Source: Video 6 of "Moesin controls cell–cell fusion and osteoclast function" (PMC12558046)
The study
Osteoclasts are multinucleated bone-resorbing cells that form when precursor cells fuse. The authors study ERM proteins (ezrin, radixin, moesin), which link the actin cytoskeleton to the plasma membrane, by removing or depleting them in mouse and human osteoclast cultures and in mice.

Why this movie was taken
It compares living cultures with and without moesin. The cells are mouse myeloid progenitors from bone marrow, immortalised with HoxB8 and driven towards osteoclasts with M-CSF and RANKL. Left panel: control (CTL; the paper's control guide RNA targets luciferase). Right panel: moesin knockout made with CRISPR-Cas9, kept as a mixed edited population rather than a clone. Images are label-free transmitted light (called DIC in the caption, bright-field in the related figure) from an Incucyte system, so there is no fluorescent marker. The related figure shows day 4 of differentiation. The caption gives one image per hour; the printed clock reads 0 h in the first frame and 9 h in the last usable one. No scale bar is visible.

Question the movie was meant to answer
How do cells in the two cultures change over time, and does the presence or absence of moesin make any difference to fusion?

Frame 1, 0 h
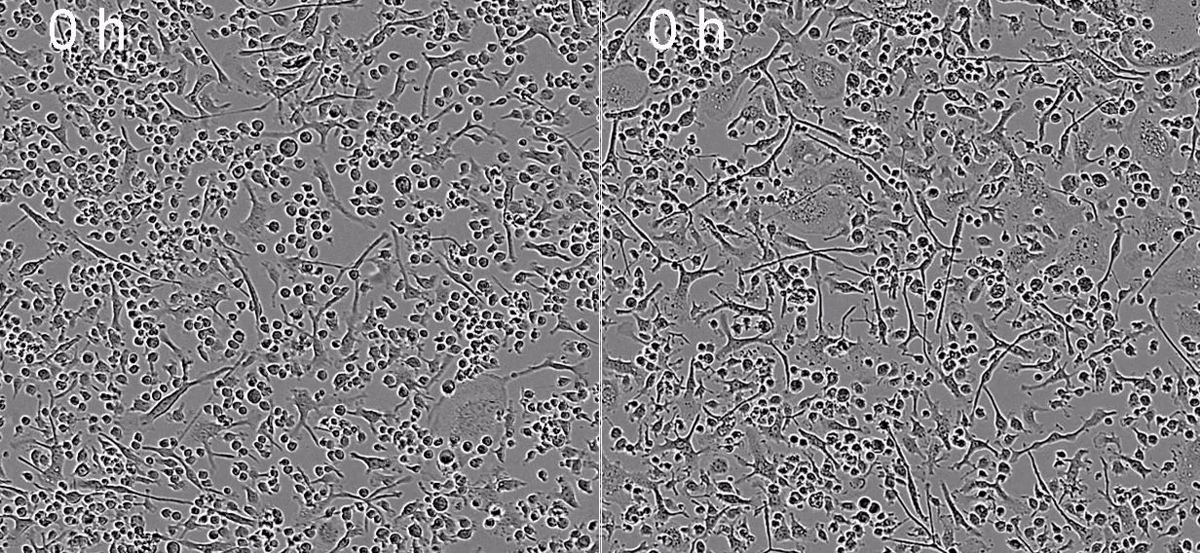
Osteoclasts form when mononucleated myeloid precursors stop dividing, adhere, meet and fuse. M-CSF keeps the precursors alive, and RANKL switches on the osteoclast programme, including the fusion machinery. Fusion requires two plasma membranes to come into close contact, so the actin cortex beneath them probably matters. Moesin, when active, tethers that cortex to the membrane. Removing it could loosen the membrane and ease protrusion and fusion, or it could weaken the contacts that fusion needs. The two cultures test which happens.

Both populations are already mixed and partway through differentiation. In the control, small rounded cells dominate, probably weakly attached precursors, though some may be dying. Spindle-shaped and branched cells have spread among them, and one obvious giant, thin, granular cell lies low in the field, probably a multinucleated osteoclast. The knockout culture already holds several such broad cells, along with many long, thin processes and fewer rounded cells between them. It therefore seems further along at the start of filming, which fits moesin restraining fusion. But one field per condition, with different local cell density and no nuclear marker, cannot establish that, and no fusion has yet been witnessed. The edited pool may also retain some moesin-expressing cells.

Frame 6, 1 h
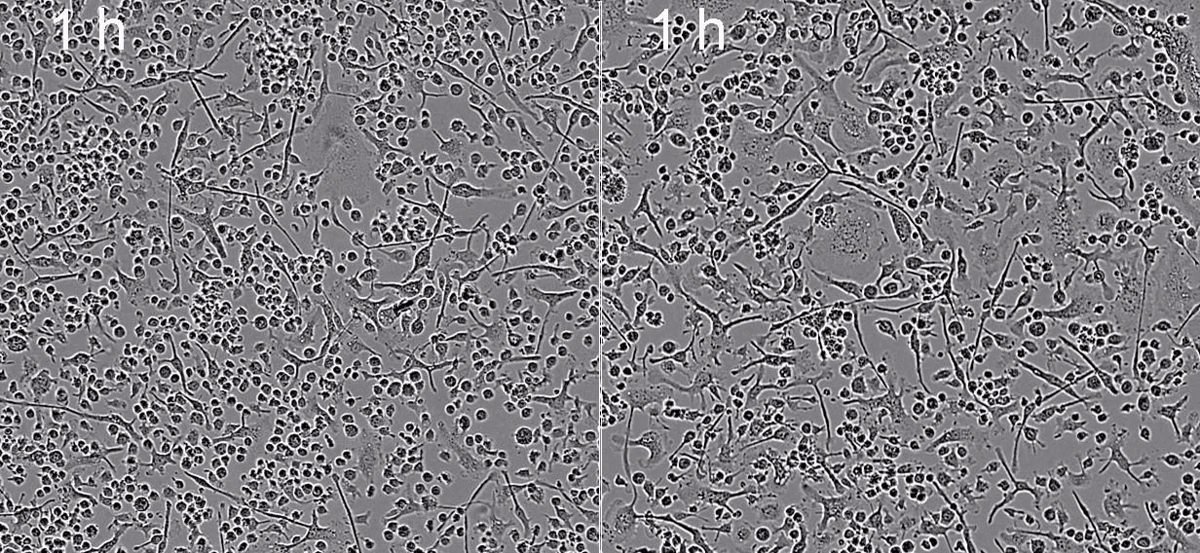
The knockout's spread cells hold their form over this hour while the precursors around them rearrange, so the culture seems to be remodelling rather than visibly fusing. Allowing for a small field shift, the branched junction of long processes and the giant granular cell beside it can be recognised again. The giant's rounded margin is now clearer, with elongated cells lying along it. It has probably spread its actin-rich edge, and those neighbours could be fusion partners, but their outlines remain separate and contact alone does not show membrane merger.

The control field has moved by nearly half its height, so only the earlier upper part is still in view. There the same elongated cells and groups of rounded precursors can be found, and none has clearly become a broad cell. The giant seen at 0 h has passed out of view, and the large thin cell now near the top lay outside the earlier view, so it is a different cell and its appearance is no evidence of new fusion. Rounded precursors still dominate, and broad cells remain more numerous without moesin, consistent with the initial difference but not yet with a faster fusion rate.

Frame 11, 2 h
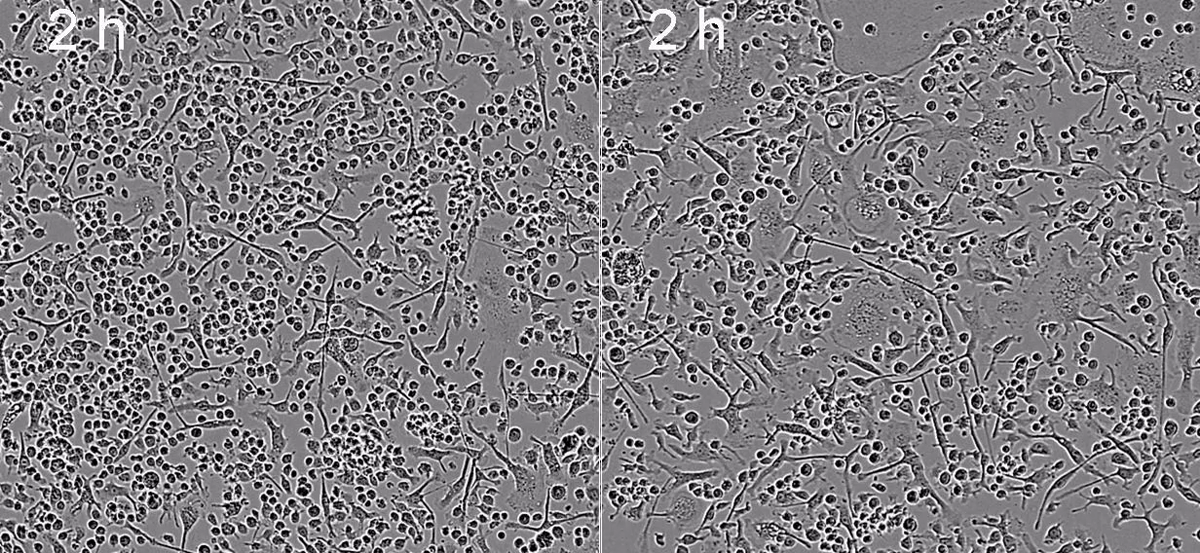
The knockout's spread cells keep remodelling their edges and contacts, with no fusion that I can confirm. After allowing for a downward field shift, the giant granular cell is again recognisable, still separate from its elongated neighbours. A smaller granular cell above it now has a clear rounded margin, probably because its actin-supported edge has spread. The long processes nearby have lost part of their branched arrangement, so these contacts are labile and need not lead to fusion. To the right, a granular cell appears broader; spreading or merger could explain this, but no partner can be traced into it.

The smooth, curved-edged expanse at the top, perhaps a very large osteoclast's thin lamella, was outside the earlier view and is not a product of this hour. The control field has also shifted; its thin giant beside a dense cluster is probably the same cell. Rounded precursors still dominate there, so the difference between cultures persists without showing a difference in fusion rate.

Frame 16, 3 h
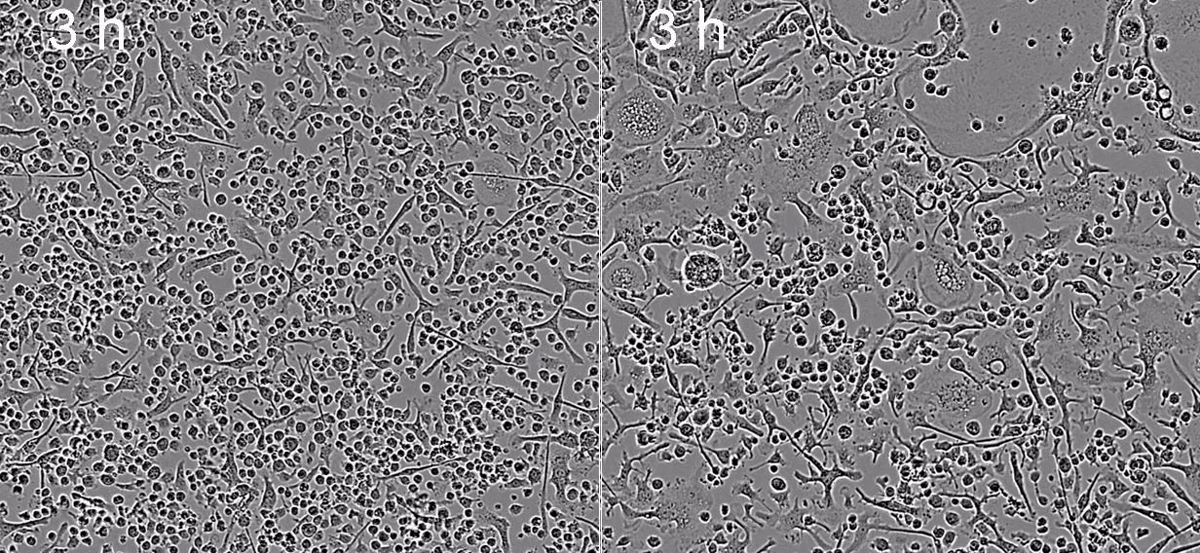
The moesin-knockout culture keeps remodelling around already large cells, and I still cannot confirm a fusion. After allowing for another field shift, the giant granular cell is recognisable and about the same size. The smaller cell above it is broader and longer, with a distinct cluster of round bodies at its centre, probably nuclei. Spreading of its actin-supported edge could explain this, as could merger with a neighbour, but no partner can be traced into it. The long process that ran between these two cells is no longer obvious, so precursor contacts again look short-lived.

The shift exposes more of the smooth expanse, whose convex margin is lined by precursors. That margin has advanced by about one precursor diameter against the cells in front of it, and a granular region adjoins one flank. This fits the spreading lamella of a giant osteoclast, though a cell-free gap is not excluded. Of the strongly granular cells near the opposite edge, the bright-rimmed one was already there at 2 h; another is newly in view.

In the control, the thin giant has moved out of view. In the part that can still be followed, a compact, thin cell with a cluster of round bodies, probably nuclei, now lies where rounded precursors were crowded an hour ago. Spreading or merger could have made it, so control osteoclasts are forming too. Rounded precursors still dominate there.

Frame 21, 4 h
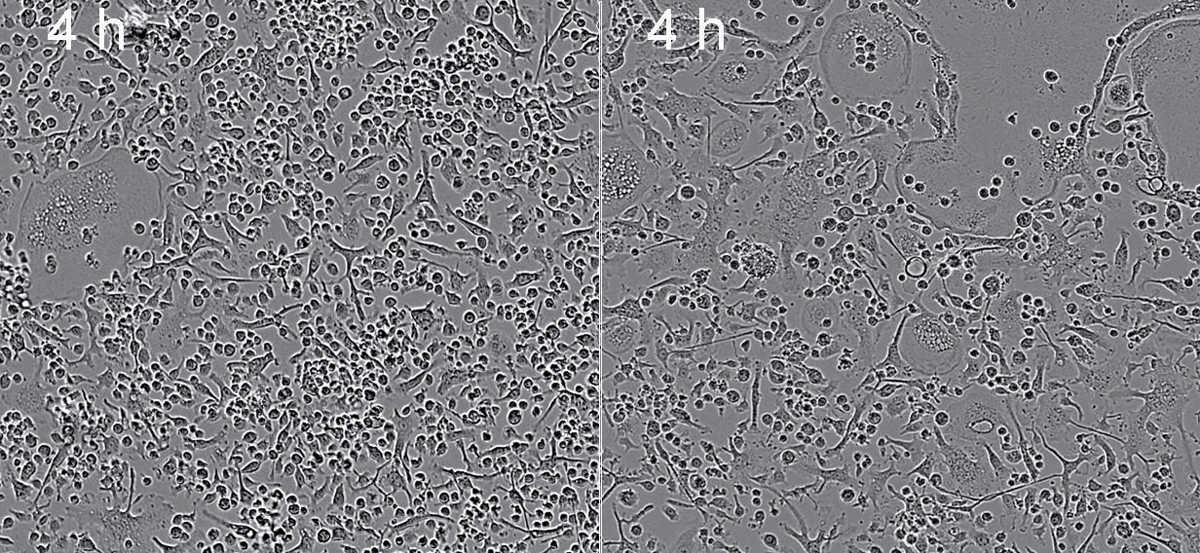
The moesin-knockout osteoclasts are reshaping and advancing their margins, and I still cannot confirm a fusion. After allowing for another downward field shift, the original giant and the smaller multinucleated-looking cell above it remain separate. The smaller cell now has a rounder, sharper outline around its cluster of probable nuclei, which suggests its peripheral actin has reorganised. The strongly rounded granular cell to their left is probably the one now lying several cell widths away without its bright rim, so it seems loosely attached rather than flattening in place. The large round cell at the top, with a nuclear-looking cluster, was mostly outside the previous view.

The smooth expanse has pushed its convex border forward again, and a cluster of round bodies, probably nuclei, is now distinct just inside its granular flank. Both fit a very large osteoclast with displaced nuclei. Beyond a narrow strip of elongated cells, more of a second smooth expanse has come into view, its convex rim granular; it is probably a neighbouring giant.

The control view has shifted again and now includes a giant, thin cell with many round bodies, probably nuclei. It was outside the previous view, so its arrival says nothing about fusion speed, but it shows that control cells can also build very large osteoclasts. Dense precursors still surround it.

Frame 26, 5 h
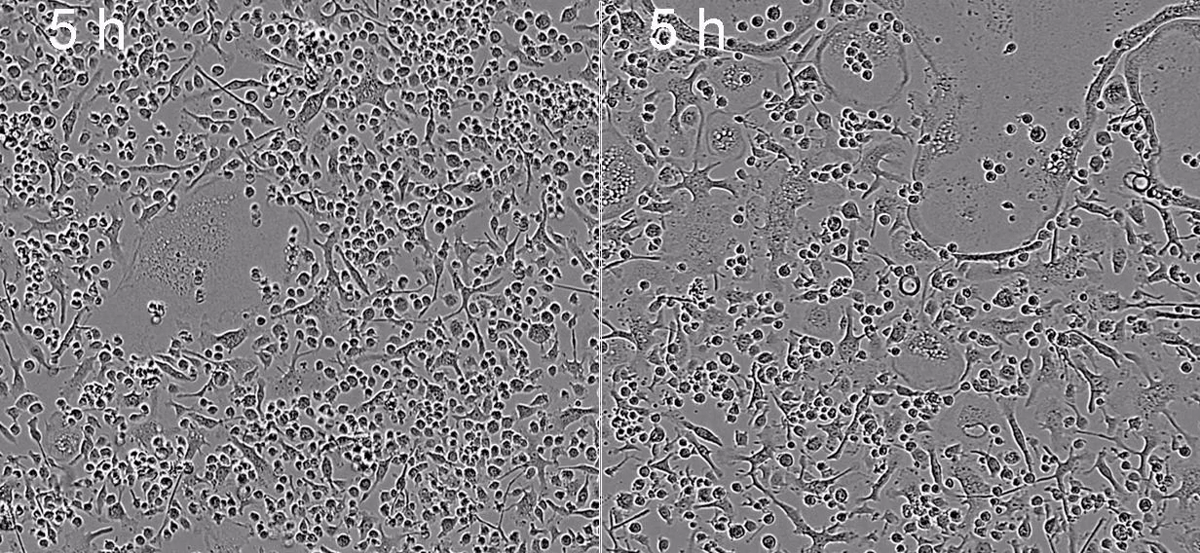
The strongest sign of fusion so far is in the moesin-knockout culture, where the smooth expanse now behaves like one giant osteoclast. The field barely shifts this time. The row of bright-edged cells along its left flank has given way to granular material and clusters of round bodies, probably nuclei, that run into the expanse without a visible border. Its ragged lower edge has become one smooth arc, with elongated cells pressed along part of it. Neighbours probably merged with the giant, and peripheral actin then pulled the joint outline taut. The giant spreading over or under those cells would look similar, and the hourly interval hides the moment of merger. This makes the earlier alternative of a cell-free gap less likely.

Nearby, the round cell with its nuclear cluster remains separate, so contact alone does not ensure fusion.

The control giant, probably the same cell after a field shift, has flatter-looking nuclei, but precursors still crowd its surroundings and no merger can be traced.

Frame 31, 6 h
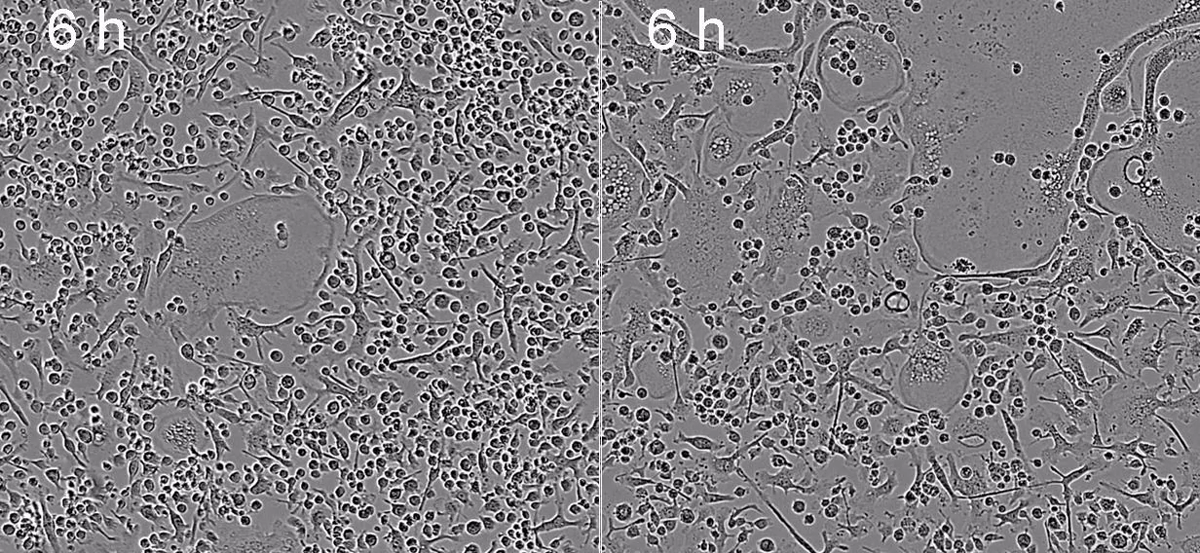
The giants are reshaping thin, rounded lamellae in both cultures, with advance and withdrawal side by side. After a small field shift, the control giant has a continuous convex edge facing its dense neighbours, but its lower margin has drawn inward and the cell is no larger overall. Several round cells that lay on or beside it are gone, and its granules and probable nuclei have almost faded, so it has probably thinned as its peripheral actin reorganised. Fusion with those cells is possible, but they could equally have floated off. Below it, a faint granular cell now shows a compact cluster of probable nuclei.

Without moesin, the largest giant keeps its smooth arc, while the granular cell below it has gained a sharp, rounded rim. The neighbouring giant, beyond the strip of elongated cells, is changing fastest. Part of its border has withdrawn into a thick granular band, while a rounded lobe containing bright granules and a large ring-like body, perhaps a vacuole, has moved into space held by elongated cells an hour ago. Spreading explains this without needing a merger. Edge rounding therefore does not require moesin loss, though broad cells remain more numerous in the knockout.

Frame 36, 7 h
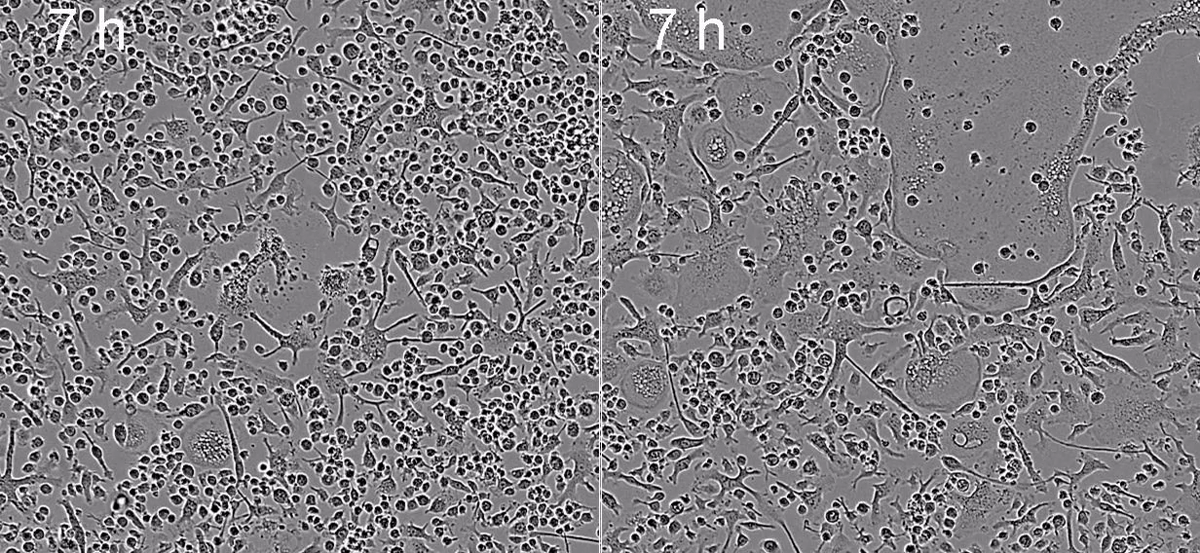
Both cultures lose a giant in this hour, so becoming a large osteoclast is no guarantee of staying one, with or without moesin. The control giant's broad lamella is gone; two compact granular masses and scattered fragments lie where it had spread, while the branched cell beside it and the smaller osteoclast below remain. Osteoclasts are short-lived in culture, so apoptosis is likely, but abrupt detachment and retraction are possible. The thinning at 6 h may have been a late stage before this loss. That smaller osteoclast has a larger, clearer outline around its probable nuclei.

Without moesin, the giant that neighboured the largest one has also withdrawn. Its rim and lobe are gone, leaving almost featureless ground crossed by faint curved traces, and a ragged, vacuolated granular band now marks the strip where the two giants met. That band could hold its retracted body, or part of it could have joined the largest giant. The largest giant survives and has pushed its left margin outward, enclosing granular clusters that lay along its flank. Its opposite margin is now a clean convex edge, with the cluster of probable nuclei that was already there lying just inside. The osteoclast below it keeps a rounded rim and a clear nuclear cluster. With one giant lost on each side, nothing here shows that moesin affects survival.

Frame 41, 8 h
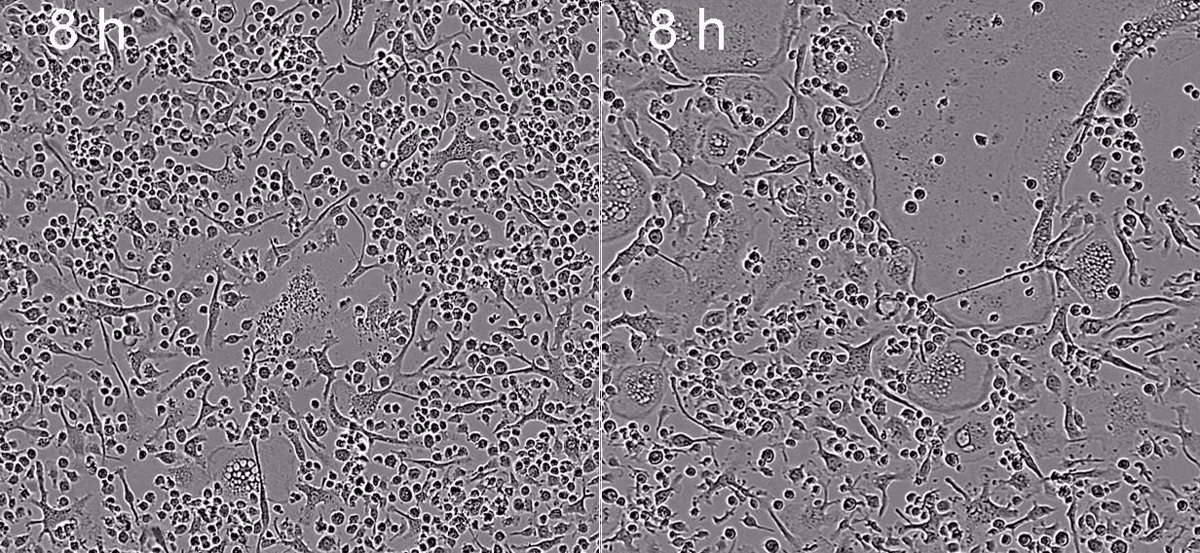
The moesin-knockout osteoclasts are still enlarging and rearranging their borders. The largest giant keeps its outer flank, while smooth lamella now bulges further past the straight process that crossed its lower edge, ending in a new arc. Either the giant spread beneath that process, or the cell already lying there spread or joined it. On the opposite flank, the granular margin has narrowed and its nuclear cluster has dispersed. Beside it a rounded cell with dozens of round bodies, probably nuclei with some vacuoles, sits where elongated cells and a spread granular cell lay an hour ago. That granular cell had stayed at the giant's corner for several hours, so it may have rounded up and gathered its contents; fusion with neighbours within the hour is also possible. The osteoclast below shows a broader lamella and a clearer nuclear cluster. The ground vacated by the neighbouring giant stays bare.

In the control, after a field shift, the collapsed giant's two granular masses remain attached, and the rounder one has flattened. That makes complete apoptotic loss less certain; partial retraction with surviving fragments is possible. The smaller osteoclast has spread a wide smooth lamella, and its round bodies are now clearly larger and sharper. Nuclei would not be expected to swell so quickly, so most of them are probably vacuoles. Precursors still dominate.

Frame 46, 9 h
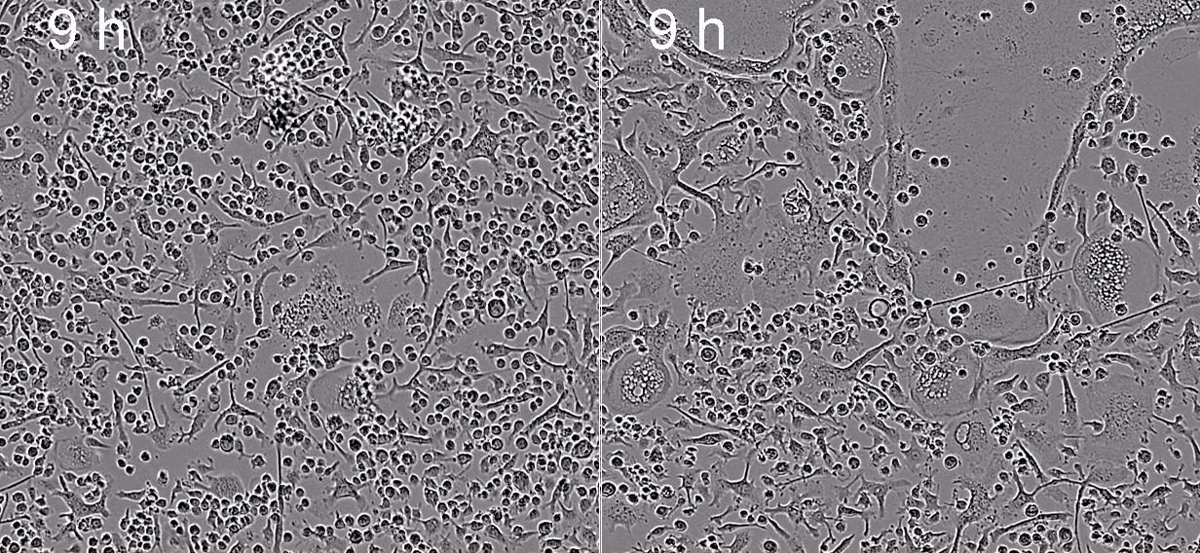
Osteoclasts are being built and lost together in both cultures in this last interval, though this field still holds more broad cells without moesin. The knockout cell beside the largest giant has widened its lamella around a larger cluster of round bodies, probably nuclei plus some vacuoles. Fusion with elongated neighbours would explain this, though spreading could too. The osteoclast low on the left has also enlarged. The one beneath the giant has narrowed but keeps a thin, curved lamella around its cluster of round bodies, so its edge has partly withdrawn without collapse. The giant's left margin has straightened into a granular band, suggesting cortical tension or a neighbour pressed against it, and fine radiating striations in its lamella, perhaps actin bundles, support reading the smooth expanse as cell rather than gap.

In the control, the smaller osteoclast has lost its broad lamella and sharp round bodies. A faint granular patch nearby may be a remnant or the small granular cell that lay beside it, so its vacuole-like bodies at 8 h may have preceded collapse. The remains of the collapsed giant have flattened and widened, which favours partial retraction over complete death. Just below them, a granular cell has spread a smooth lamella around a clearer cluster of round bodies, partly hidden by a clump of rounded cells, so a control osteoclast is also being built. The out-of-focus clumps are probably floating rounded cells.

The movie fits moesin restraining fusion, but the initial difference and untracked mergers prevent a rate comparison.

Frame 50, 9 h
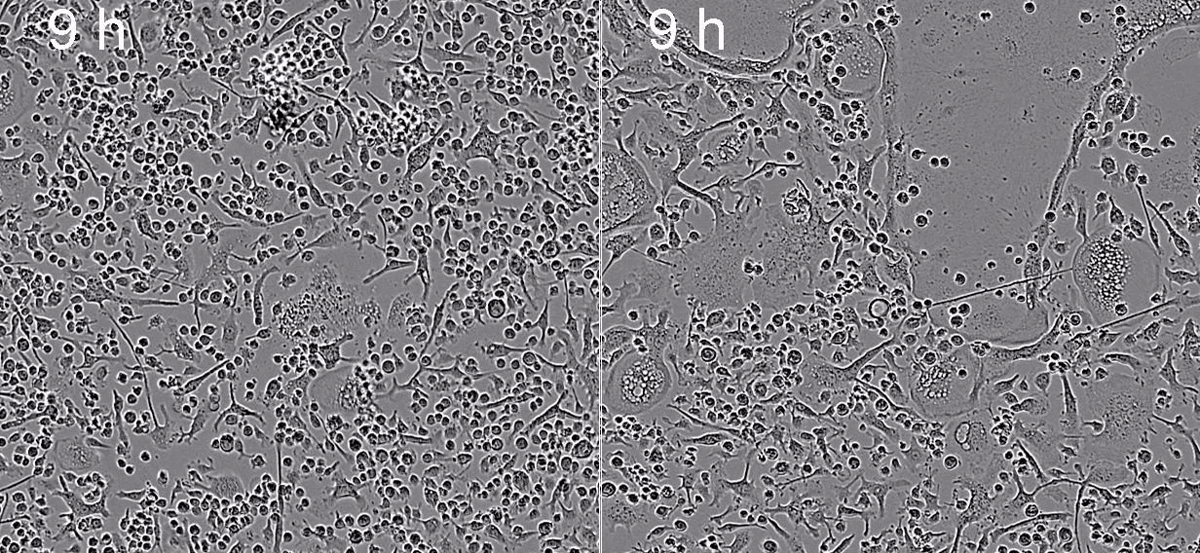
The osteoclasts and their precursors show no change here: every cell in both cultures sits exactly as before under the same 9 h clock, so this is the same moment held rather than a pause in fusion or movement. It adds no evidence about moesin.

The held view does show that, without moesin, the smooth bulge below the straight process contains a faint granular patch. That could be the nuclear region of a separate cell, or nuclei brought into the giant by fusion, and this view cannot distinguish them.

